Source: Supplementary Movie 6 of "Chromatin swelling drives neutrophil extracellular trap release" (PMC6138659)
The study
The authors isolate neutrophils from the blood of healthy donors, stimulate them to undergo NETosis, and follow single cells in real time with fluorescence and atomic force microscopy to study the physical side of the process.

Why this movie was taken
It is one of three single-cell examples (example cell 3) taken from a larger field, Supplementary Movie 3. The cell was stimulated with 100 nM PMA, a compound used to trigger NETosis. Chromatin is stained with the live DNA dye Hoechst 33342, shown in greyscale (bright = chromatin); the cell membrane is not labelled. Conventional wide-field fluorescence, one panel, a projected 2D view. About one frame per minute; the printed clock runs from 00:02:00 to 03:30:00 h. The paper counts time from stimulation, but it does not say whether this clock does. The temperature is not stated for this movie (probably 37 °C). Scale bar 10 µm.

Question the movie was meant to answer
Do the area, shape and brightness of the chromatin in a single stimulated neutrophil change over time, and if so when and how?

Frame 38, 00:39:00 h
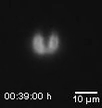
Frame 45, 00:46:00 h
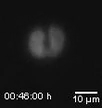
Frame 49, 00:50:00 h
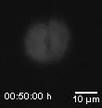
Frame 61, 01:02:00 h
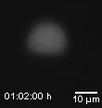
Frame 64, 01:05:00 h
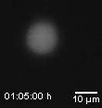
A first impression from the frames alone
Decondensation starts in one lobe and reaches the other minutes later, and the first lobe stays ahead. Seen: at about 00:42-00:43 one lobe is already wider and dimmer while its partner is still compact and bright. By 00:46 both have swollen, but the first lobe is dimmer and reaches further, and a step between the lobe ends persists to about 00:50. Established: in PMA-driven NETosis, histone processing and lamina failure come before swelling. Inference: the trigger may be local, such as a lamina rupture or protease entry in one lobe, and then cross the bridge. Permeabilisation of the whole nucleus at once would be expected to swell both lobes nearly together. The lobed shape might thus act as a brief compartment.

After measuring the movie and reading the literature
NETosis nuclei sometimes start swelling one lobe first
When this human neutrophil prepares to release its DNA as a trap, one nuclear lobe loosens one to two minutes before its connected partner; 6 of 21 nuclei in the same recording show a lag of at least a minute beyond noise, while most of the others do not.

What cannot be tested comes first. No live movie carries a lamin marker and these cells have no depth data, so the cause of the lag, and any role for the bridge, stay inference.

A neutrophil nucleus is a few lobes joined by narrow bridges. In NETosis its chromatin swells abruptly, and the paper gives each cell one start time. In this cell the lobes do not start together. The right lobe dims to 80 % at frame 41.5, the left at 43.2; area grows by a quarter at 40.8 and 43.1. A second tracker gives a smaller lag, 1.2-1.3 min, still beyond simulated synchronous lobes (p = 0.002 or less). The lead then shrinks and brightness almost equalises, so 'stays ahead' is only partly right, and the step between lobe tops was partly made by a shift at frame 39.

Focus is a minor rival: each lobe's share of the stain does not change and area rises as brightness falls. Yet one confocal lobe dims and recovers through focus.

How common is it? In the parent field 8 of 21 nuclei exceed the noise simulation, 6 of 21 by at least a minute; 13 do not. The authors' example cell 1 (Movie 4, matching track 44) is a clear case. In Movie 7, by eye, 2 of 7 LPS cells and 1 of 4 PMA cells are clear, and no ionophore cell. Confocal Movie 1 shows none of 5. Staggered onset is therefore real in a subset.

The best explanation is a local start. At this stage the paper's fixed cells show lamin B1 torn on one side with chromatin bulging out. That the tear lies in the leading lobe is inferred. Spread across the bridge is weaker still: dimming appears early at the right base and bridge, but tip rays break the order, and separate tears would look alike. The smaller lobe leads in only 9 of 21.

The paper plots whole-nucleus area and direction-dependent swelling speed, which it reads as a position effect, but no lobe timing was found in what I read. Seven searches found no report of it; the most relevant live-imaging paper could not be opened. This is a modest, testable refinement: film lamin B1 with chromatin in 3D every few seconds and ask whether the leading lobe holds the tear.

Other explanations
1. Tilt or focus change of one lobe (about 12 %). For: wide-field; right-lobe shift at frame 39; its outer edge was already softer (80-20 % width 6.4 against 4.2 px at frame 38); one confocal lobe dims and recovers through focus; and the optically sectioned cells are synchronous. Against: area rises with dimming, brightness share is unchanged, no reversal, and the left lobe then follows a similar curve.
2. Simultaneous start, right lobe swelling faster (about 10 %). For: the right lobe holds less stain (0.77). Against: at frame 40 the left lobe is at 1.00 in mean and area while the right is at 0.94 and 1.10; across 21 nuclei the smaller lobe leads in only 9.
3. Uneven local enzyme supply, or separate ruptures in each lobe at different times (about 25 %). Not excluded.
4. Cell boundary or position limiting one side. The paper attributes direction-dependent swelling speed to nucleus position (Fig. 6a, Supplementary Fig. 11). This concerns averaged speed rather than start time; no membrane label here, so not excluded (about 10 %).
5. Compression or cropping artefact (under 2 %): the same sequence is in the separately encoded parent file (template match r = 0.99).
Rivals overlap, so the figures need not sum to 100.

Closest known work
Nearest: PMC6138659 (source, opened). Same: one-sided lamin B1 rupture at t1, and direction-dependent swelling speed. Left as new: staggered start time between lobes of one nucleus in live cells, with a frequency (8 of 21).
PMC8899566 (opened, passages): lamin B disintegration by 60 min of PMA and small rupture sites later; fixed cells, no lobe timing.
PMC11384698 (opened, passages): nesprin-1 and LBR breakdown before envelope rupture, lobe distortion; no order within the nucleus.
PMC10418979 (opened, passages): staged nuclear swelling and loss of segments; fixed cells, whole-cell measures.
PMC9813678 (opened, passages): expansion microscopy of the nucleus; no live onset.
PMC7132277 (Thiam 2020): could not be opened and could contain this.
PMC11883270, PMC12669966 (abstract openings only): local DNA-poor blebs and rupture in other cells.

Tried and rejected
- Permanent lead of the first lobe: rejected; brightness nearly equalises.
- Step between lobe tops as evidence: weakened; partly present at frame 39.
- Universal staggering: rejected; 13 of 21 nuclei in Movie 3 and 5 of 5 in Movie 1 are not staggered beyond noise.
- Smaller lobe leads: rejected; 9 of 21.
- Clean wave round the U: not shown; tip rays contradict it.
- Limits: compact nuclei were split by their long axis, which hides real lobes; nuclei with 3-4 lobes have inflated lags, allowed for in the null; the null assumes noise correlation of 0.7 between frames; no correction for 21 tests, of which about 1 false positive is expected per level.
- Discarded automated lags in Movie 7, some of them large: PMA 4.9 (nucleus at cell rupture) and ionophore 3.6 (synchronous by eye), one undefined; sixth confocal track lost (2.9).
- Tracks 34 and 46 excluded: membrane rupture, not onset.

